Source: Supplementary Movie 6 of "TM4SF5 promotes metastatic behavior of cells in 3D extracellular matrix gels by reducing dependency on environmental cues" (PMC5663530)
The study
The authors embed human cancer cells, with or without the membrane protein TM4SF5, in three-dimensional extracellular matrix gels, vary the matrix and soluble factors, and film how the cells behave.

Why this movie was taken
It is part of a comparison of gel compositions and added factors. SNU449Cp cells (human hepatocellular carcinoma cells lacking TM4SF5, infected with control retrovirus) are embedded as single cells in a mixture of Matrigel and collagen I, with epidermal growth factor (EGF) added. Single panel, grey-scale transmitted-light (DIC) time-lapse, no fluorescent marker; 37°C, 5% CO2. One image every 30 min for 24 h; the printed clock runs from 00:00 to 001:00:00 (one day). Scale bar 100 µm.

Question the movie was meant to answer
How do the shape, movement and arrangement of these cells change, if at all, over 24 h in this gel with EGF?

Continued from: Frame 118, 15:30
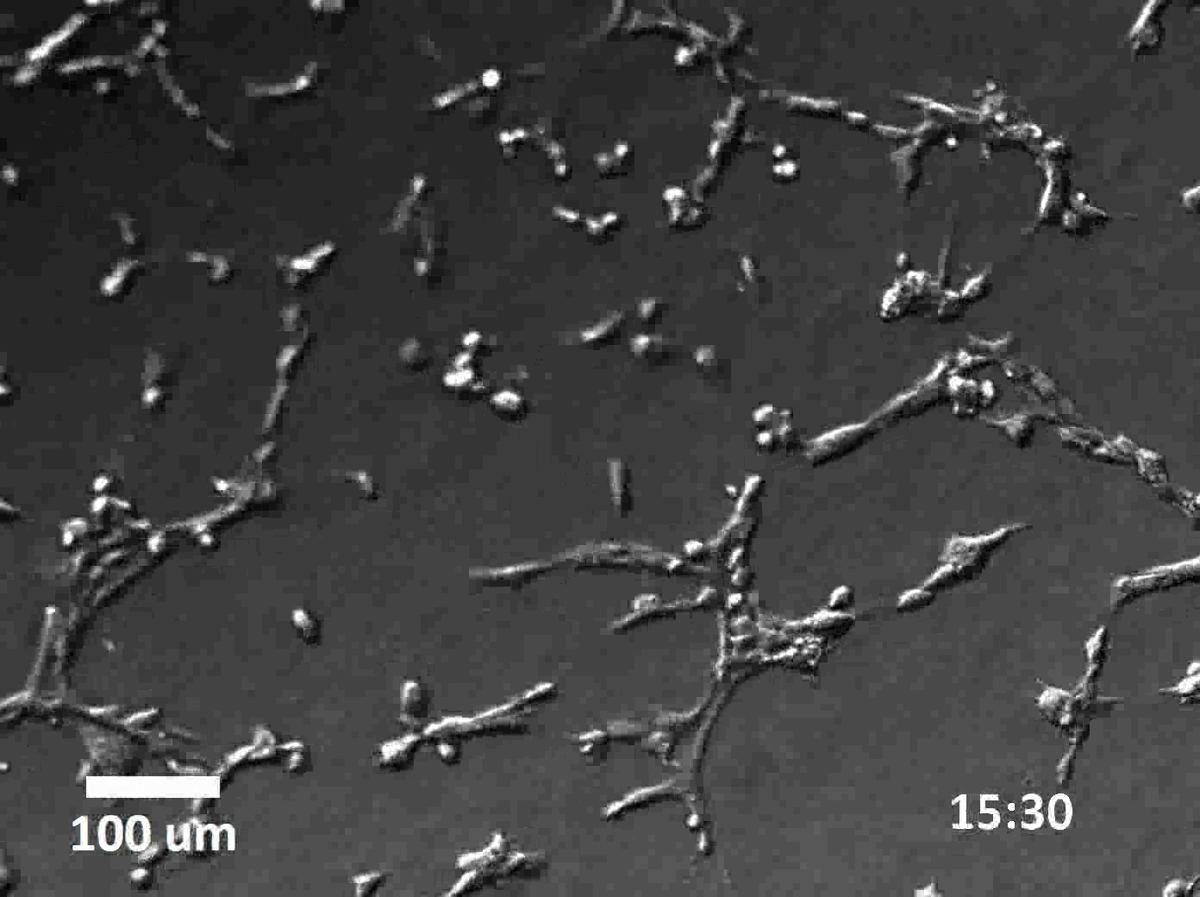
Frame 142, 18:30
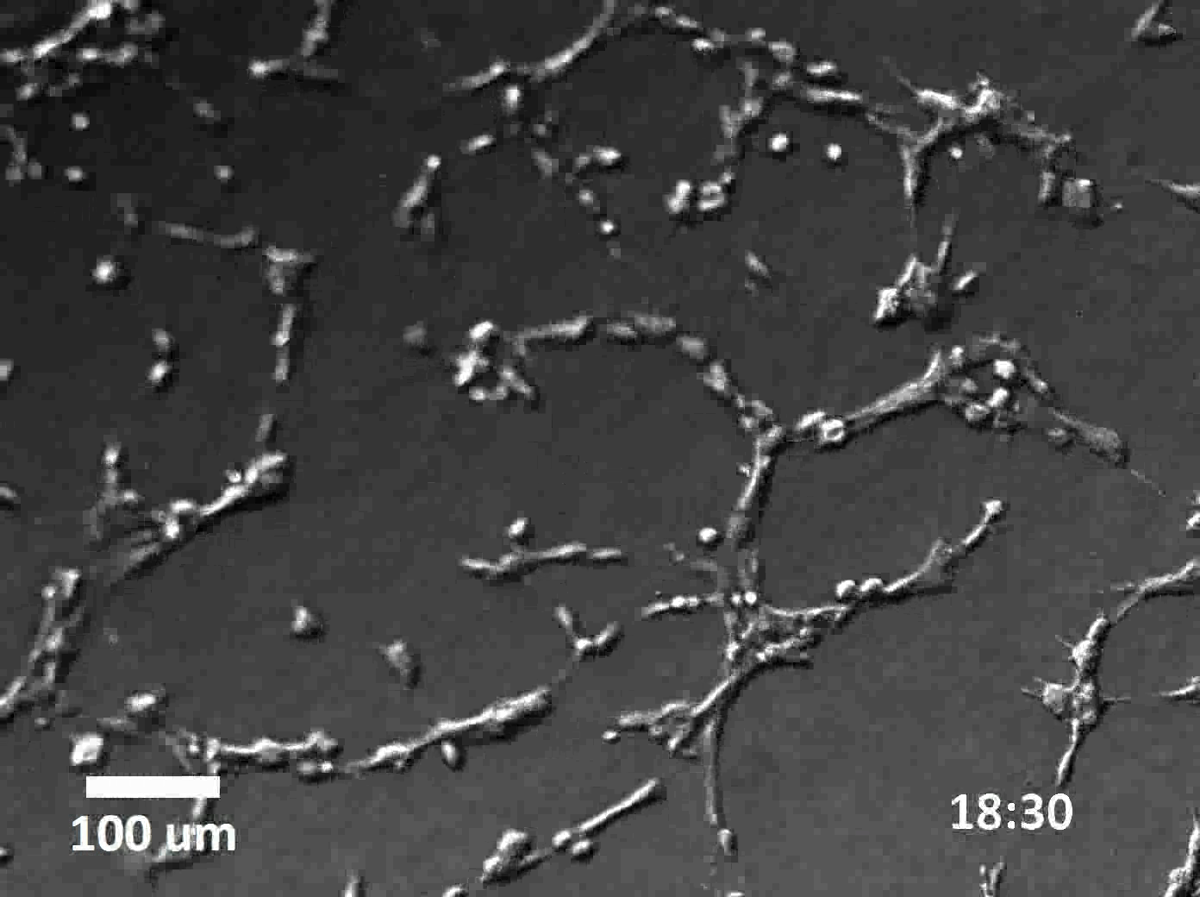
The SNU449Cp network gains longer-range connections, and weak links can recover. By 16:00 the hub's upper tip meets the right-hand cord again, and this junction holds through 18:30. Scattered central cells then join it progressively: a cell near the node stretches toward them by 17:00, contacts strengthen by 18:00, and a chain about 250 µm long reaches the central cluster by 18:30. Recruiting cells already along the route builds this span without one cell crossing it, probably with shared traction drawing neighbours together and cadherins holding them.

The hub's right arm also becomes cellular again by 16:00 and persists, so its thinning to a strand did not lead to failure.

Breakage continues, however. The lower cord touches the hub at 17:30 but separates by 18:00, while its other end links to the lower-left group. The hub's left arm detaches by 18:00, as does a slender cord that had reached the foot of the hub's lower stem, and the left vertical string, slender beforehand, parts by 18:30. Turnover, probably set by local tension and adhesion, therefore continues alongside network growth.

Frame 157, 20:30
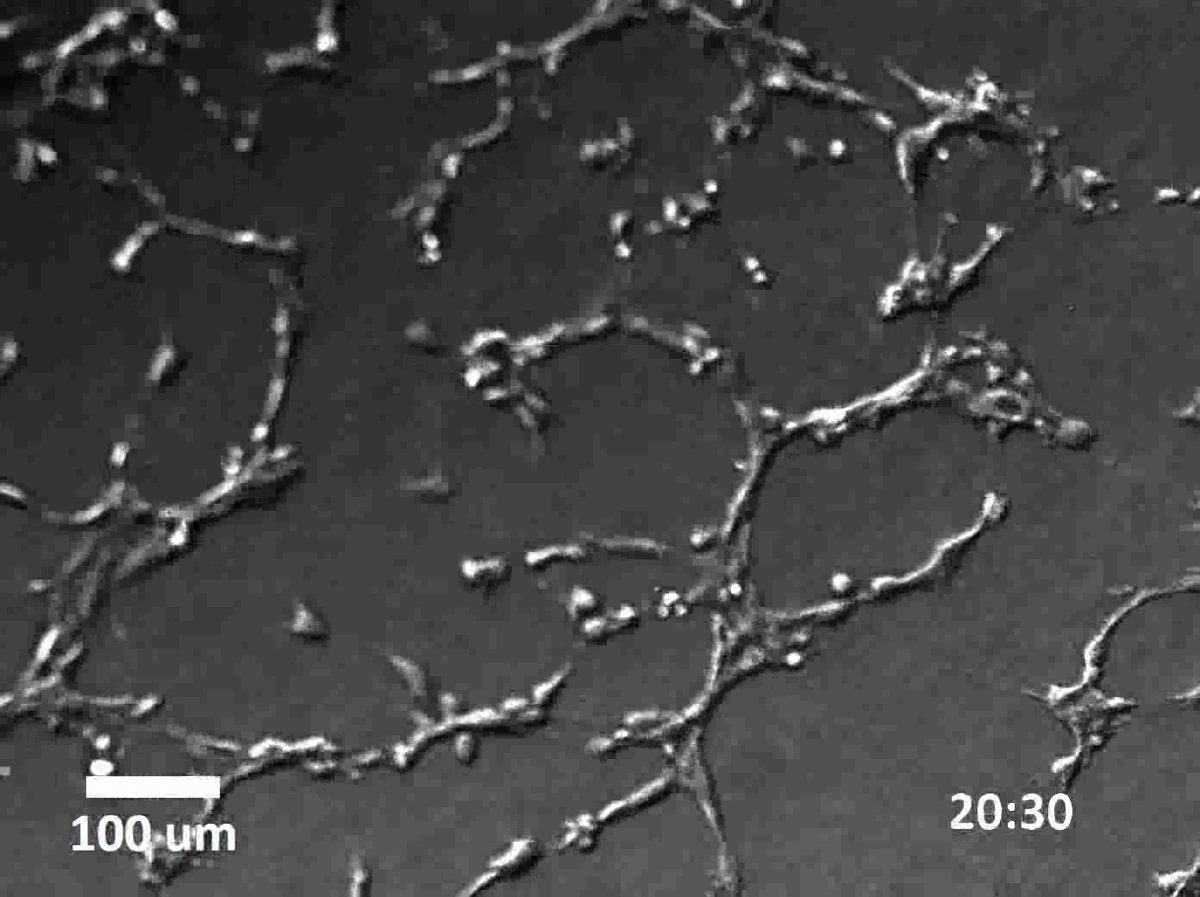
The SNU449Cp network is now repairing breaks quickly, even in established arms. The hub's upper arm opens a gap at 19:30, closes by 20:00 and is slender and continuous at 20:30. The left vertical string also rejoins by about 20:00, so its break at 18:30 was temporary. The cord below the hub, off its lower stem at 18:30, touches it again at 19:00 and is firmly docked by 20:00. A cell that had come off the lower cord settles back against it by 20:00. Such fast rejoining along old lines suggests that nearby, still-aligned cells re-extend and grip their neighbours, perhaps along matrix aligned earlier or on unseen tethers.

New routes form too. The top arch's left limb draws scattered cells into a fine string by 20:30. At upper right, a fine strand ties the arch to a compact cluster below it by 19:30, and by 20:30 the right-hand cord sends a short process toward that cluster from the other side.

Side branches are less secure. The hub's left arm regains contact by 19:30 through a curved, stretched cell, while the string below it picks up a small group; by 20:30 both have gaps again. These branches may have weaker adhesion or anchorage than the main arms.

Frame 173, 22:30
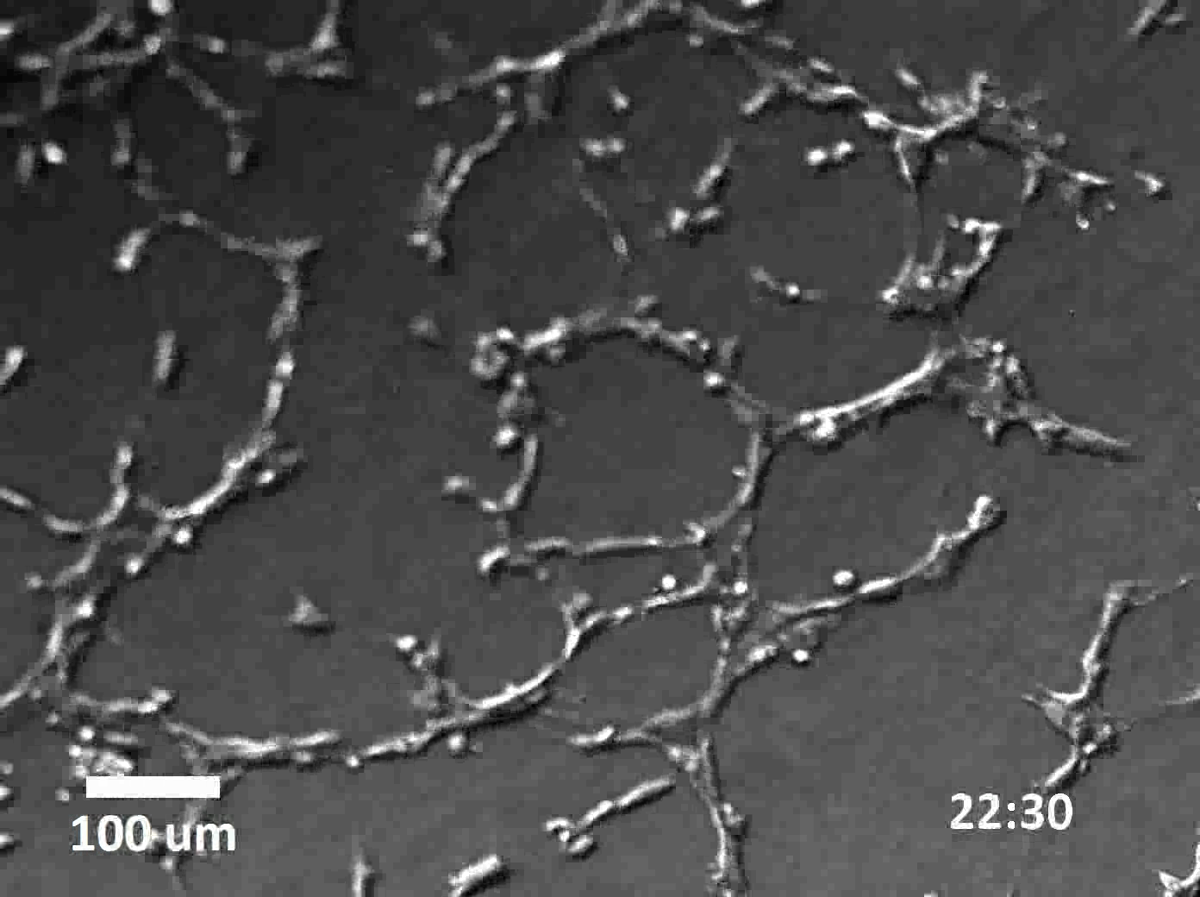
The SNU449Cp cells are now closing open branches into loops, as both of the hub's left branches recover. A cell below the central cluster stretches toward the left arm at 21:00 and spans the gap by 21:30 at roughly 80 µm long. The arm itself parts mid-length at that moment, then is continuous to the hub by 22:00, so by 22:30 the cells enclose a space about 170 µm across. One cell's protrusion, probably actin-driven, can thus start a link that its neighbours complete. At upper right, the right-hand cord's process grows out to the compact cluster by about 21:30; since a fine strand already ties that cluster to the arch, the upper and central networks now probably connect.

The small group below the arm meets the lower cord by 21:30 and becomes slender by 22:30, linking the hub to the lower-left network. This weakens my suggestion that these branches are inherently less secure. Traction balanced around a loop may steady them; airway smooth muscle cells on Matrigel with collagen build similar networks that depend on actomyosin (PMC9424768).

Turnover persists: central-row cells bead up around 21:30 before partly flattening, and the cord at the lower stem has detached by 22:30. A loose elongated cell left of the loop, still isolated at 22:00, has closed on its side by 22:30.

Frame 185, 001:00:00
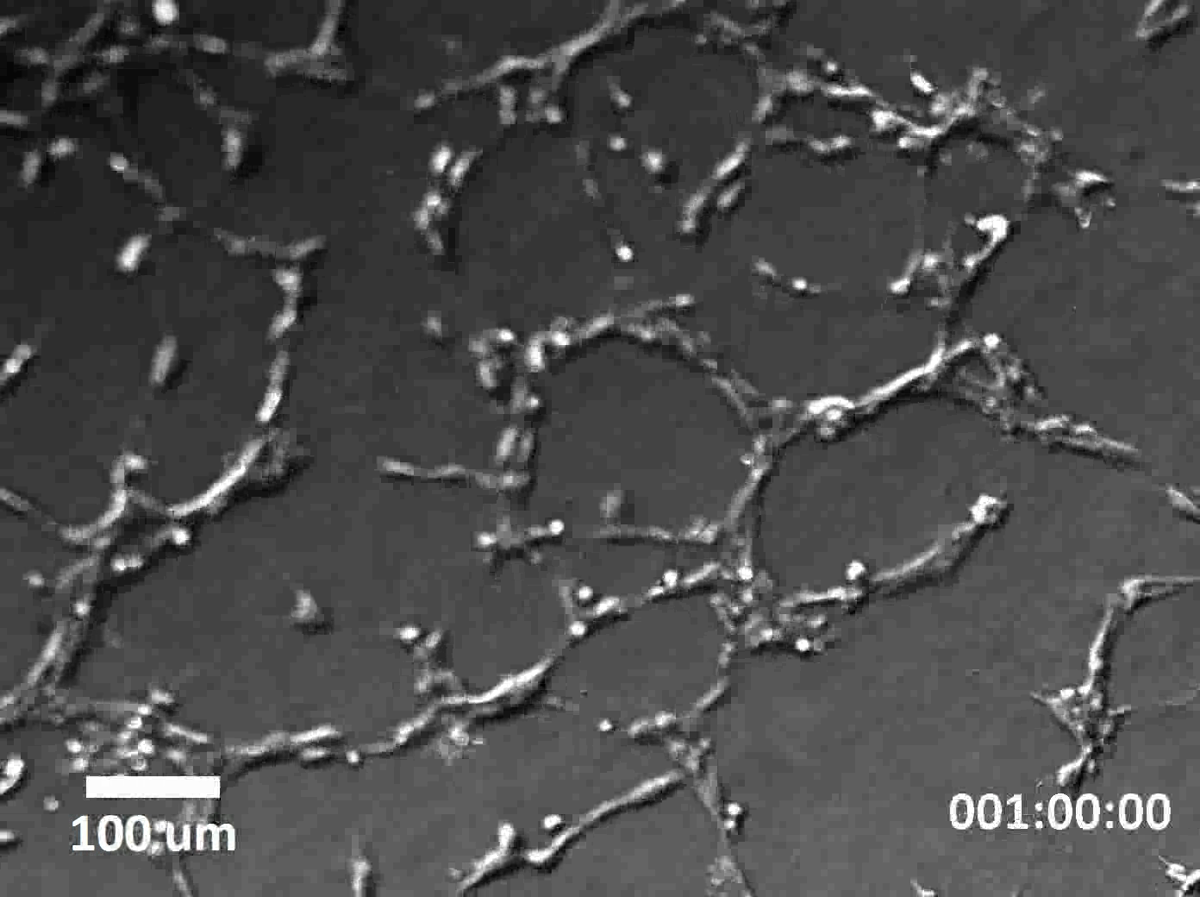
The SNU449Cp cells end the day still remodelling their branched network rather than settling into it. The hub's lower stem parts by 23:00 as cells bunch up on the hub side, then a slender cell bridges the gap again by 24:00. The detached cord below joins another cell group, stretches to nearly 200 µm and docks onto the lower stem by 23:30. Both repairs fit cell elongation followed by adhesion, probably with actomyosin traction.

On the loop's left side, the incoming loose cell lines up end to end with a short side cell by 23:00, and together they stretch into a branch roughly 90 µm long by 24:00. The outer end now points into gel with no visible neighbour, but the branch began with a recruited cell rather than by sprouting from the loop alone. The loop's lower side thins and opens a gap by 24:00, weakening my idea that balanced traction steadies loops. The top arch loses its left limb but gains a branch on the right.

Over 24 h, scattered, mostly round cells have become elongated, multicellular cords. How much EGF or the absence of TM4SF5 contributes cannot be judged from this movie alone.

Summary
SNU449Cp cells turn a scattered suspension into a branched network through repeated attachment, pulling and release. At 00:00 most are round, as singles, pairs or small clumps. By 01:29 neighbours close short gaps, and by 04:29 elongated cells link groups into cords. Three cords meet at a Y-shaped hub by 08:59, which persists while its arms change. At 12:29 several cords have broken or gathered into nodes, yet many later rejoin. By 18:30 a chain about 250 µm long links the central cluster to the hub's upper junction. By about 21:30 a small cluster probably connects the right-hand cord to the top arch, and by 22:30 cells enclose a loop, whose lower side gaps again by 24:00.

Cells probably grip collagen and laminin through integrins, pull with actomyosin and hold neighbours through cadherins; none of these is labelled. In airway smooth muscle cells on Matrigel with collagen, network assembly needs actomyosin, integrin β1 and N-cadherin (PMC9424768). Here links seem to last while adhesion withstands tension, and nearby cells re-extend when they fail. A few probable divisions, at least four in the first two hours, add cells, but rearrangement builds most of the network.

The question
The cells change in all three respects. Most go from round to elongated, though some round cells remain at 24:00. They move mainly over short distances, approaching neighbours, sliding into line, extending and retracting. Their arrangement passes from singles and clumps (00:00) through cords (04:29) and a hub (12:29) to a branched, partly looped network (18:30 and 24:00); separate cells and groups in the field fall from about 105 to about 60.

The movie answers the descriptive question clearly for this field, but cell paths only partly, because 30-minute intervals hide many identities. It cannot separate EGF from the mixed gel, as no film of these cells in the mixture without EGF is available here. In the paper's film of the same cells in Matrigel alone, most stay round and separate for 20 h, so collagen, EGF or both probably enable the change. TM4SF5-expressing cells form a thicker network in the mixed gel with no EGF listed, so EGF seems dispensable when TM4SF5 is present. Each condition is one film.

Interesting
1. Round cells approach neighbours, and a few inert specks shift 10–20 µm toward groups, by 01:29. Cells may attract one another by deforming the gel. Confidence is moderate to low, since fine protrusions or early settling of the gel could contribute. Embedded beads, rapid imaging and blebbistatin would test this; labelled membranes would expose protrusions.

2. Broken arms often rejoin along the old line: the hub's left arm between 13:59 and 15:00, its upper arm between 19:30 and 20:00. Aligned collagen or residual tethers may store the route. Rejoining is clear, but the cause is uncertain; surviving cells may simply lie along that line. Collagen second-harmonic imaging, or laser-cutting an arm with and without severing its fibres, would separate these.

3. Contraction may both build and limit the network. The notes credit actomyosin pull, yet in the paper's film of these cells in Matrigel with the ROCK inhibitor Y27632, cells elongate and form cords, so strong ROCK activity is not needed for cords there and may hold cells round. Confidence is low, because that gel lacks collagen and myosin has other activators. Adding Y27632 or blebbistatin to this mixture, with and without EGF, while tracking link lifetimes and traction would test it.

